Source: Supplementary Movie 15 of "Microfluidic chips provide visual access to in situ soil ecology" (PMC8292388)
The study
The authors place soil against the open side of transparent silicone (PDMS) and glass chips, or bury the chips in the field, and film natural soil microbes, soil solution and minerals inside the artificial pore space, about 7 µm high.

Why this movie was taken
It belongs to observations of condensed water droplets that form spontaneously in the entry area, an open space with round pillars 100 µm wide. The chip was initially air-filled and was incubated with lawn soil in the laboratory (experiment 3). The organisms are an unidentified natural soil community. Imaging is bright-field, with no stain. Right: the recording. Left: a drawn key to the same view, with chip pillars grey (c), air yellow (a), water blue (w) and bacteria red (b). Scale bar 20 µm. No clock is printed; the frame interval and the day after inoculation are not given.

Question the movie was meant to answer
Where are bacteria found among the water and air areas between the pillars, and how do they move there?

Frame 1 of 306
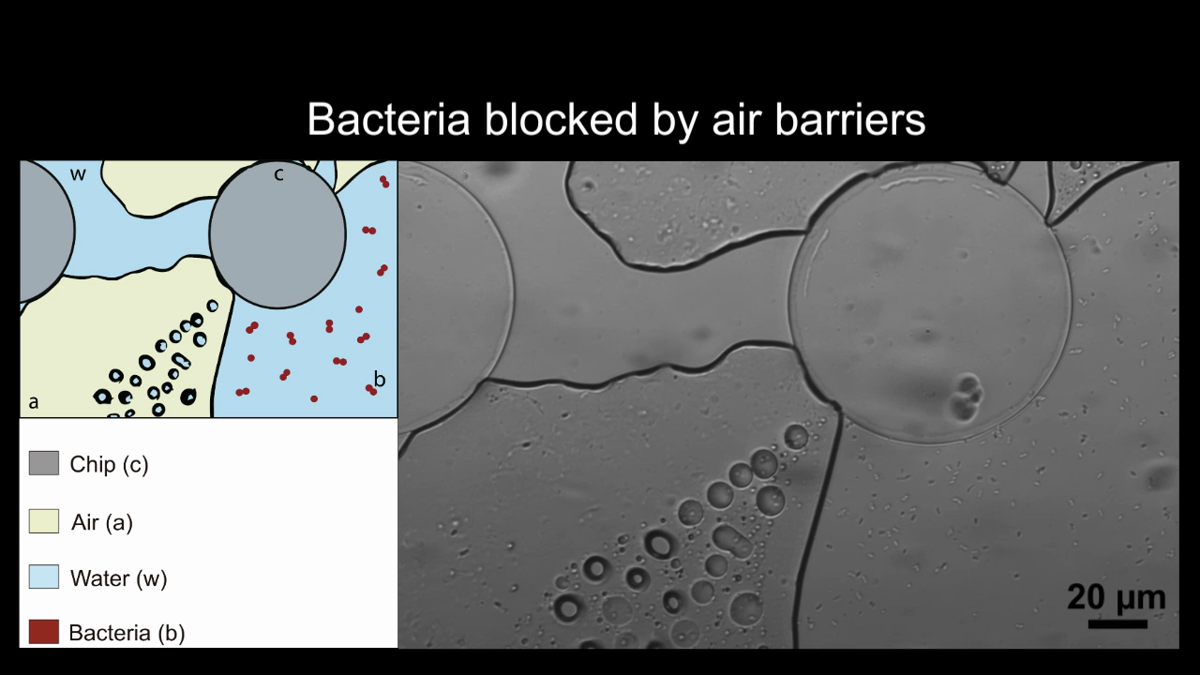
This is a miniature unsaturated soil pore space, where water, air and solid surfaces decide where bacteria can live and travel. Swimming bacteria need liquid around them: flagella cannot propel a cell through air, and surface tension at a meniscus generally holds cells in the water. Wet pores therefore become separate habitats unless water, or a film thick enough for a cell, connects them. The movie probes whether bacteria in one water body can reach its neighbour.

At present the community is unevenly distributed. Many short rods, roughly 2–3 µm long, are scattered through the water beside and below the right-hand pillar, whereas the water bridge between the two pillars shows no recognisable cells. Air pockets reach the pillar wall on both sides of the bridge, their thick dark menisci apparently cutting it off from the populated water. Thin wall films could still link the two, but would be hard to see here.

The lower air pocket holds isolated droplets up to about 10 µm across, consistent with condensation from humid pore air; water that formed this way would start without cells, which may also explain the empty bridge. The specks in the air areas cannot be identified as bacteria, and swimming cannot be judged from one frame.

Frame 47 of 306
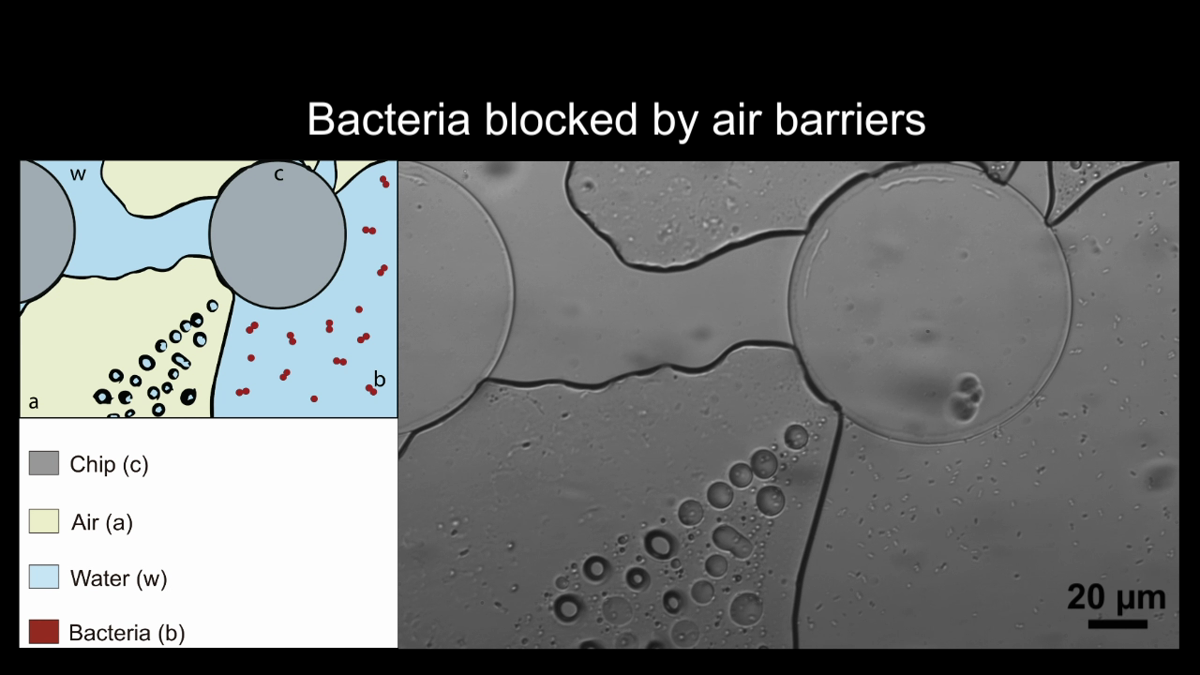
Almost all the bacteria hold still, so this water body looks less like a swimming suspension than like a surface dotted with settled cells. About a hundred rods lie beside and below the right-hand pillar, and nearly every one keeps both its place and its angle. They are probably attached to, or resting on, glass or PDMS; cells suspended in water would be turned and shifted by Brownian motion. Only a handful do so: one rod just below the pillar turns and shifts by about half a micrometre, and a few fainter ones wander nearby with no steady heading.

No rod enters the water bridge or crosses the meniscus, and rods are, if anything, sparser near the interface than farther away. The bridge does hold one pale speck, smaller than the rods, that wanders by a micrometre or two; it could be a small cell or a mineral or organic particle. With so few cells moving, the air barrier is hardly being tested.

The menisci and droplets keep their positions and sizes. Evaporation and condensation may be near balance, or simply slow: in another movie of this study, condensation droplets in an air-filled chip enlarge over days.

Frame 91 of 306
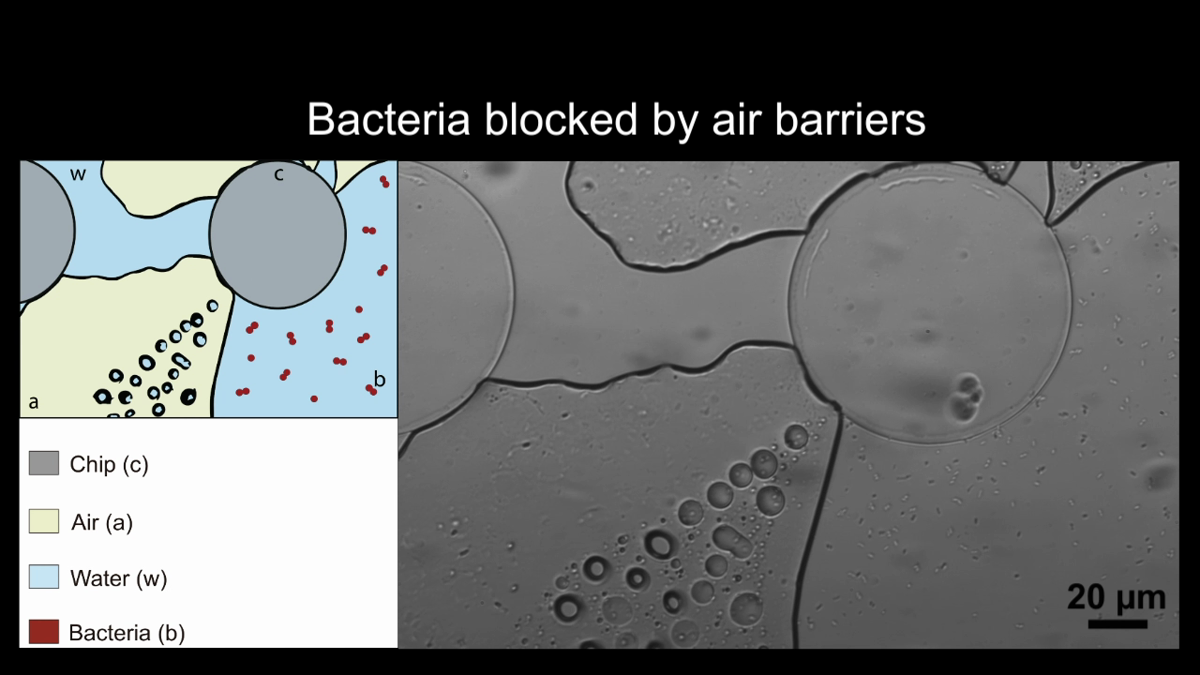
The two water bodies remain separate, and the bacteria in the populated one remain mostly settled: nearly all rods beside and below the right-hand pillar keep their exact places. Among the few loose ones, a faint rod below the pillar wanders about 3 µm and turns as it goes, without a steady heading. This is what Brownian motion does to a free rod, and it does not require flagella. The bridge between the pillars stays free of recognisable rods; its single pale speck still wanders within a few micrometres. The bridge continues out of view, however, so connections elsewhere cannot be excluded.

The air–water boundaries do not measurably move. The bridge's lower edge also keeps the same wavy outline: a freely sliding meniscus would be expected to relax to a smooth arc, so this suggests contact lines pinned by surface roughness, deposits or patchy wettability. Pinning would probably let the air barrier outlast small humidity changes. Neighbouring droplets neither merge nor visibly change size, so condensation is not building a new route for the cells over this interval.

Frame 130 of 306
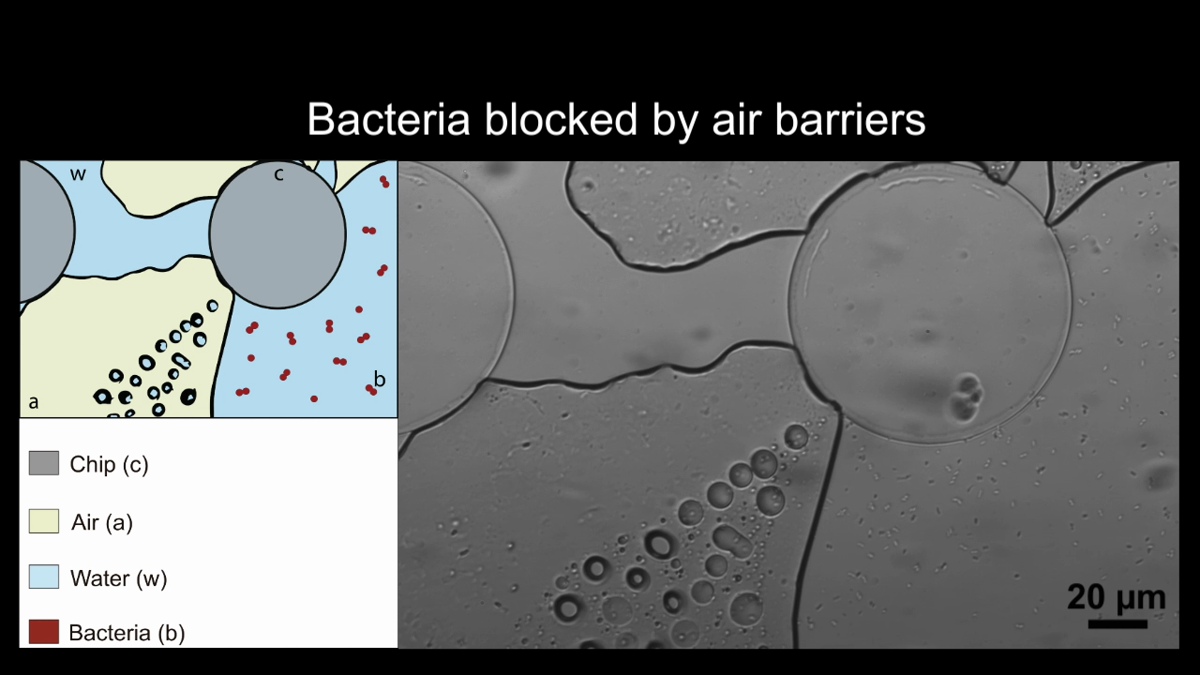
The bacteria stay in their own water body, nearly all of them motionless, and the air barrier still holds. A loose dark rod beside the right-hand pillar shifts by nearly 2 µm and swings round, while its neighbours keep their places. The bridge gains no recognisable rod and the menisci and droplets stay put.

The specks in the air pockets keep the same positions, even those close to the bridge. They are therefore not bacteria travelling through a wall film; they could be deposits, tiny condensate droplets or stranded cells. Stillness alone does not mark them as non-living, because most rods in the water are just as still.

The barrier is probably selective, since air stops swimmers and dissolved nutrients but lets oxygen and other gases pass. In other work, swimming Bacillus subtilis moved to the highest oxygen on offer (PMC5516866), and Pseudomonas putida piled up at the edge of air gaps (PMC13637486). Such crowds need cells that swim. With almost none moving here, the lack of a crowd at the interface says little about oxygen or about how these cells sense it.

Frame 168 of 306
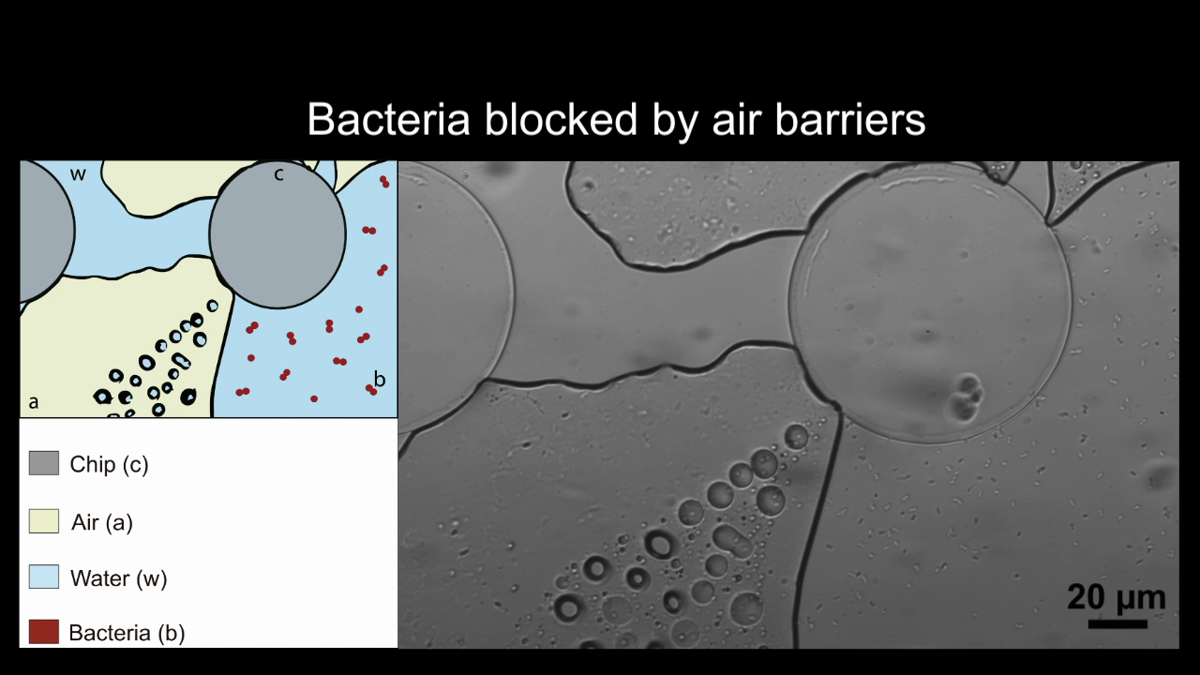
The system is in the same state: most bacteria beside and below the right-hand pillar stay settled and a few loose rods wander or turn within a micrometre or two. The bridge stays free of recognisable rods, and the menisci, droplets and specks in the air hold still. The steady number of rods reflects the same cells staying put, not a balance of arrivals and departures.

One possible weak point of the barrier is the pillar wall, where about 25 µm, roughly ten cell lengths, separates the populated water from the bridge. In other systems, free-swimming bacteria cover that distance within seconds, but no rod here sets out on such a run. Water often lingers in the corners where a pillar meets floor and ceiling, and the dark edge along this stretch could hide such a wedge. If one is present, it may be too thin for swimming: on rough wet surfaces, capillary pinning in thin films overwhelms flagellar thrust and dispersal almost stops (PMC4725831). It might still pass dissolved molecules, so isolation of the cells need not mean complete chemical isolation.

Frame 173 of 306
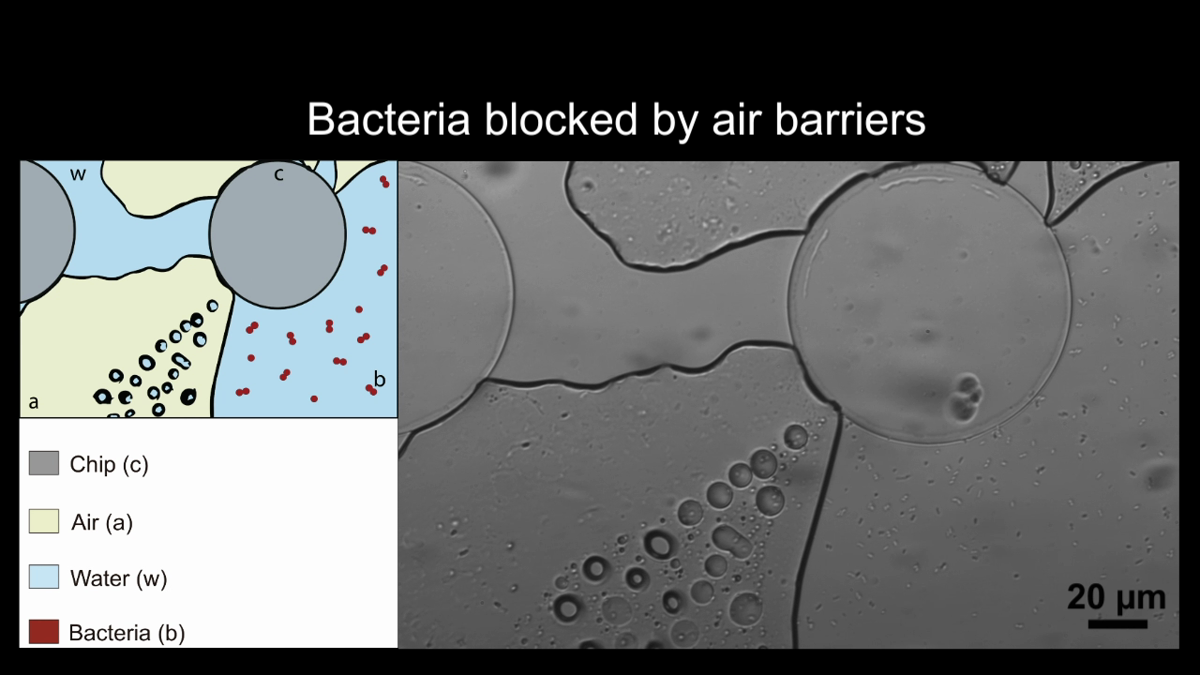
The system did not visibly change over these few frames: menisci, droplets and the specks in the air keep their places, and no rod enters the water bridge. Nearly every rod beside and below the right-hand pillar can be matched to itself, and even the loose ones shift by less than about half a micrometre. No cell makes the sudden long displacement expected of a swimmer.

The bridge does contain a few faint, blurred patches near its lower edge, but they stay fixed and are far more diffuse than the rods. Similar smudges lie over the air and the solid pillar, so they are probably out-of-focus material outside the pore space rather than hidden bacteria. The one small speck that wanders in the bridge is fainter and smaller than the rods, and cannot be identified as a cell. Because the pore is only about 7 µm high, cells suspended in the bridge should be roughly as visible as those in the populated water, which supports reading the bridge as empty of such rods.

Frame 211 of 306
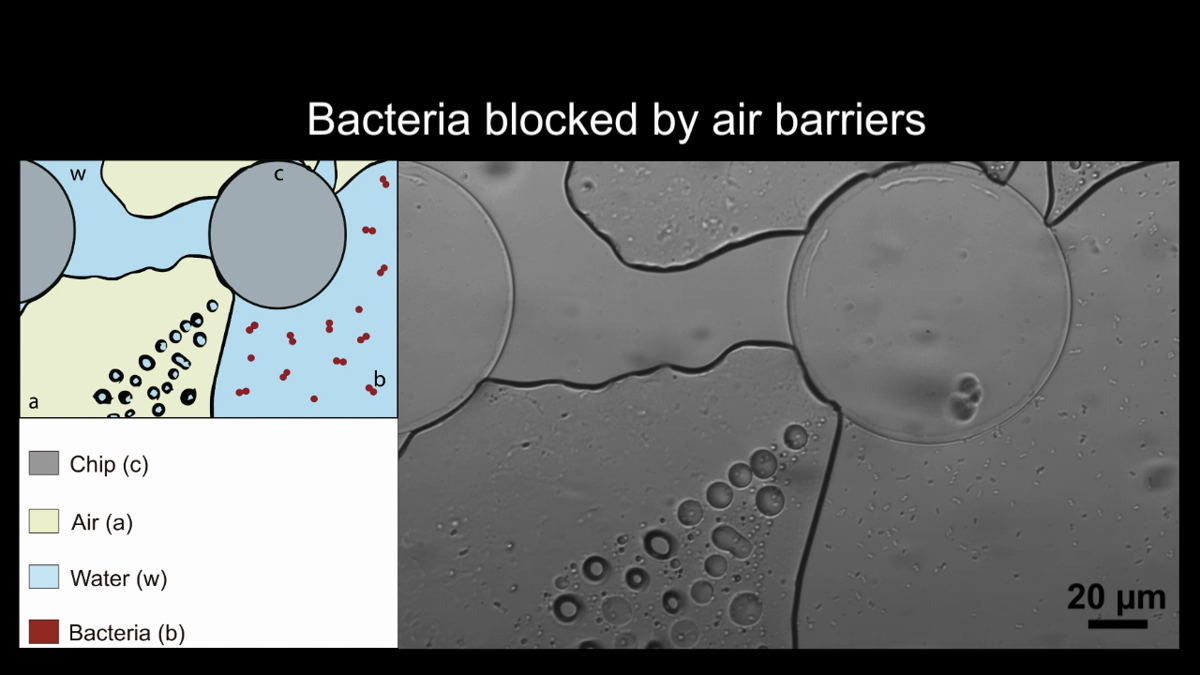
The bacteria remain mostly settled inside their own water body, and the air barrier still holds. The rods near the meniscus below the right-hand pillar are the same individuals in the same places, not a stream of cells arriving and leaving. A loose faint rod near them, within about 10 µm of the air, only wanders beside a small fixed group. Another dark rod, which has looked round as if seen end-on, shifts by nearly a micrometre. None appears on the air side or in the water bridge as a recognisable rod, and no crowd forms at the interface.

The condensate gives further support for pinned contact lines. One elongated, waisted droplet, probably two that merged earlier, keeps its shape, whereas surface tension would quickly round it if its edge could slide. Its tiny neighbours also persist, so vapour exchange is slow on this timescale. These droplets are probably separate micro-habitats too. Several contain small dots, but these show no clear movement and could be surface deposits, so the frames do not show that bacteria live inside.

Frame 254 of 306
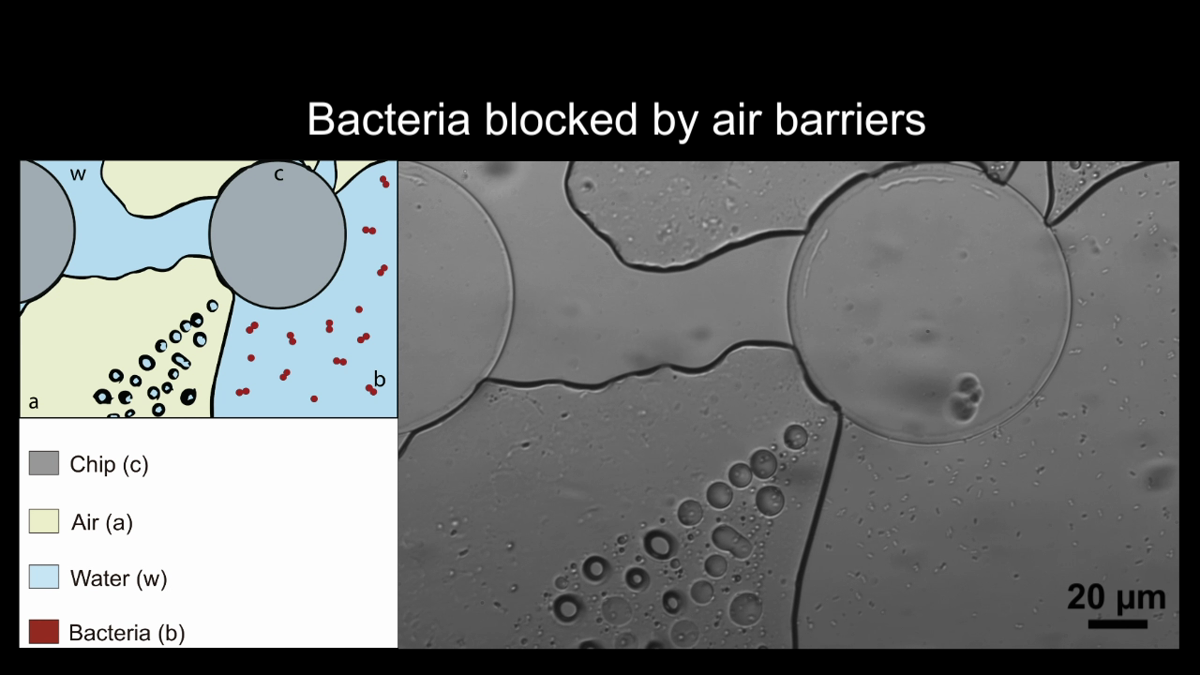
The bacteria in the populated water form an uneven mixture: well over nine in ten hold their place, and a few move around them. Fixed rods are spread through the whole water body, including beside the right-hand pillar and along its lower wall. The mobile rods wander or turn within a few micrometres. One dark rod below the pillar changes from a round, end-on look to a lengthwise one as it shifts by about 1 µm, as if it tips over or swings on one end. These paths lack a steady heading and look like Brownian motion; swimming is not needed to explain them.

The stationary rods are probably attached to, or resting on, glass or PDMS, and could be living or dead. Attachment would keep a cell in wet pore space and can, in other systems, precede biofilm growth, but no cluster grows here. Some rods appear dark and others bright, probably because they lie at different depths, so both floor and ceiling may carry settled cells.

Even the mobile cells stay on their side: no rod enters the bridge, and the menisci and droplets hold still. A barrier facing so few free cells meets few encounters, so its apparent tightness should be read cautiously.

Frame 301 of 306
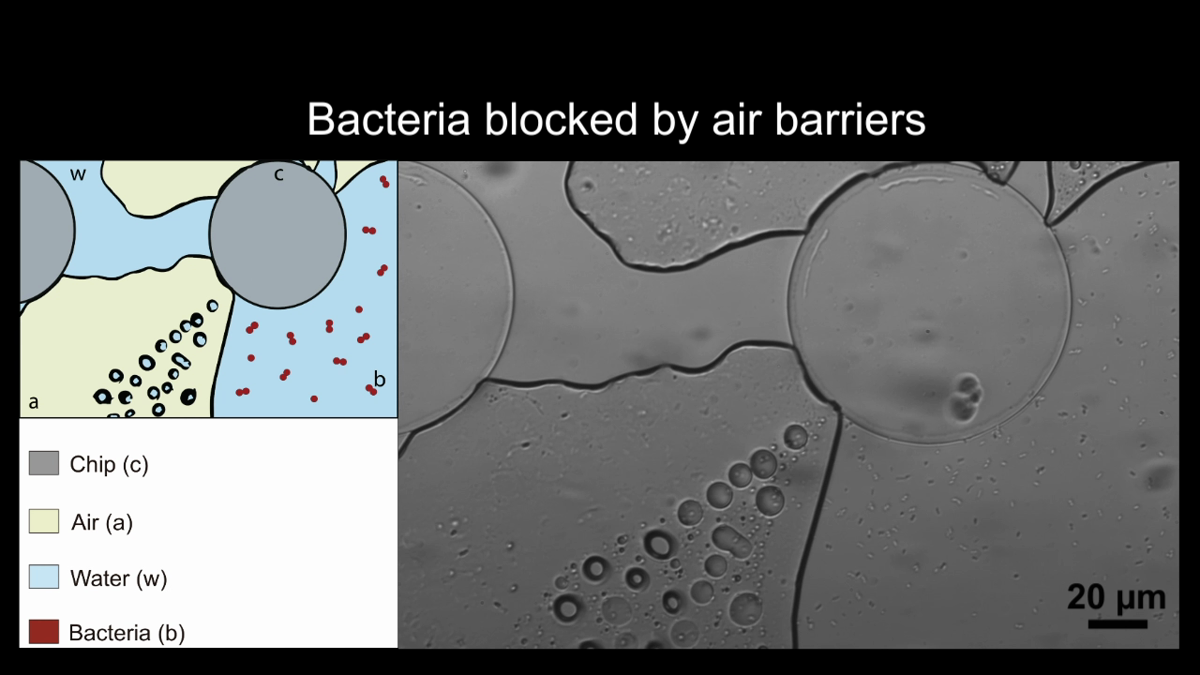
The air barrier holds to the end of this interval: menisci and droplets keep their places, and no recognisable rod enters the water bridge. Nearly all rods in the populated water stay put. The few exceptions show two kinds of freedom. One rod low in the populated water tilts slightly without leaving its spot, as a cell held at one point might. A loose rod beside the right-hand pillar fades as it jitters, probably because it tilts or changes depth within the 7 µm pore.

A second, narrower barrier lies on the far upper side of the right-hand pillar. There a small air pocket tapers to a tip on the wall, and only that tip, a few micrometres wide, separates the populated water from a narrow water sliver. No rod is recognisable in the sliver, and whether it reaches the bridge out of view is unknown.

The movie therefore shows cells confined to one water body while it was filmed. That air is the cause remains an inference: few cells move at all, the bridge may simply never have been colonised, and no rewetting event was recorded to test whether bacteria would enter once the waters join.

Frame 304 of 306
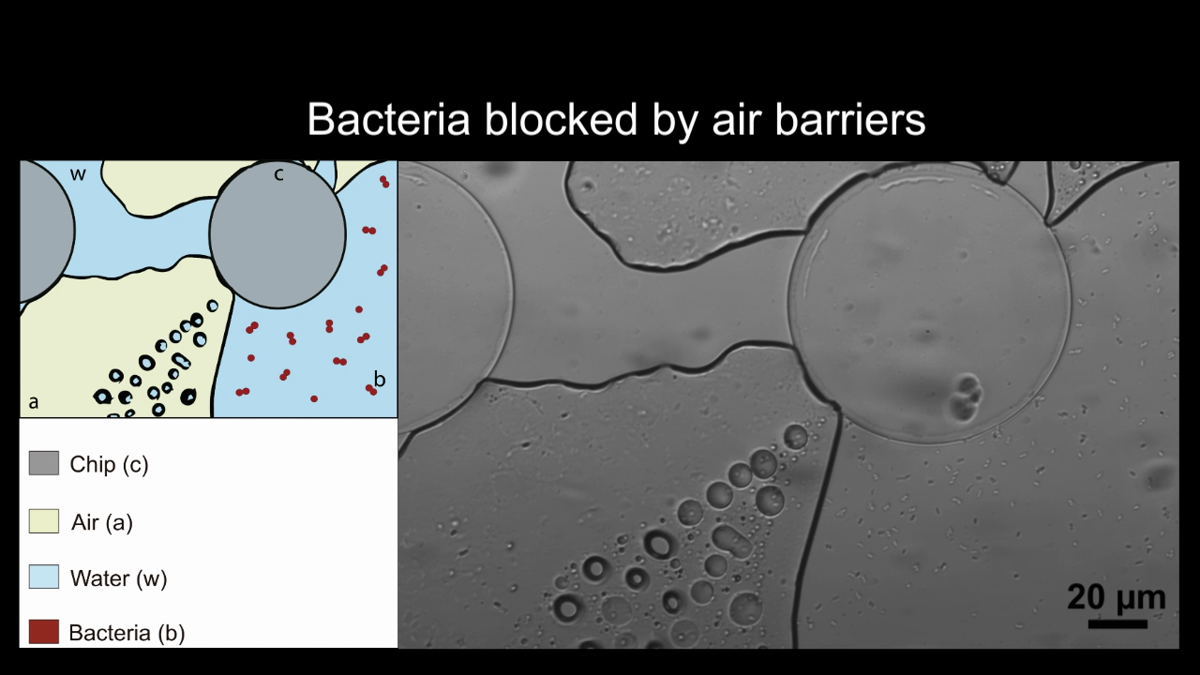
The system did not visibly change over these three frames. The menisci on both sides of the water bridge keep their outlines, including where they meet the right-hand pillar. The condensate droplets neither grow, shrink nor merge, and no recognisable rod appears in the bridge or on the air side. Nearly all rods in the populated water keep their exact places, and the few loose ones shift by no more than a fraction of a micrometre.

So short a step adds little evidence about the barrier, because a rare crossing could easily fall outside it. It does fit a stable water layout holding mostly settled cells. Two limits on bacterial range therefore probably act together here: the water bodies are divided by air, and few cells are moving within theirs. Wetting that joined these waters could let loose cells drift or be carried across, whereas settled ones would first have to detach.

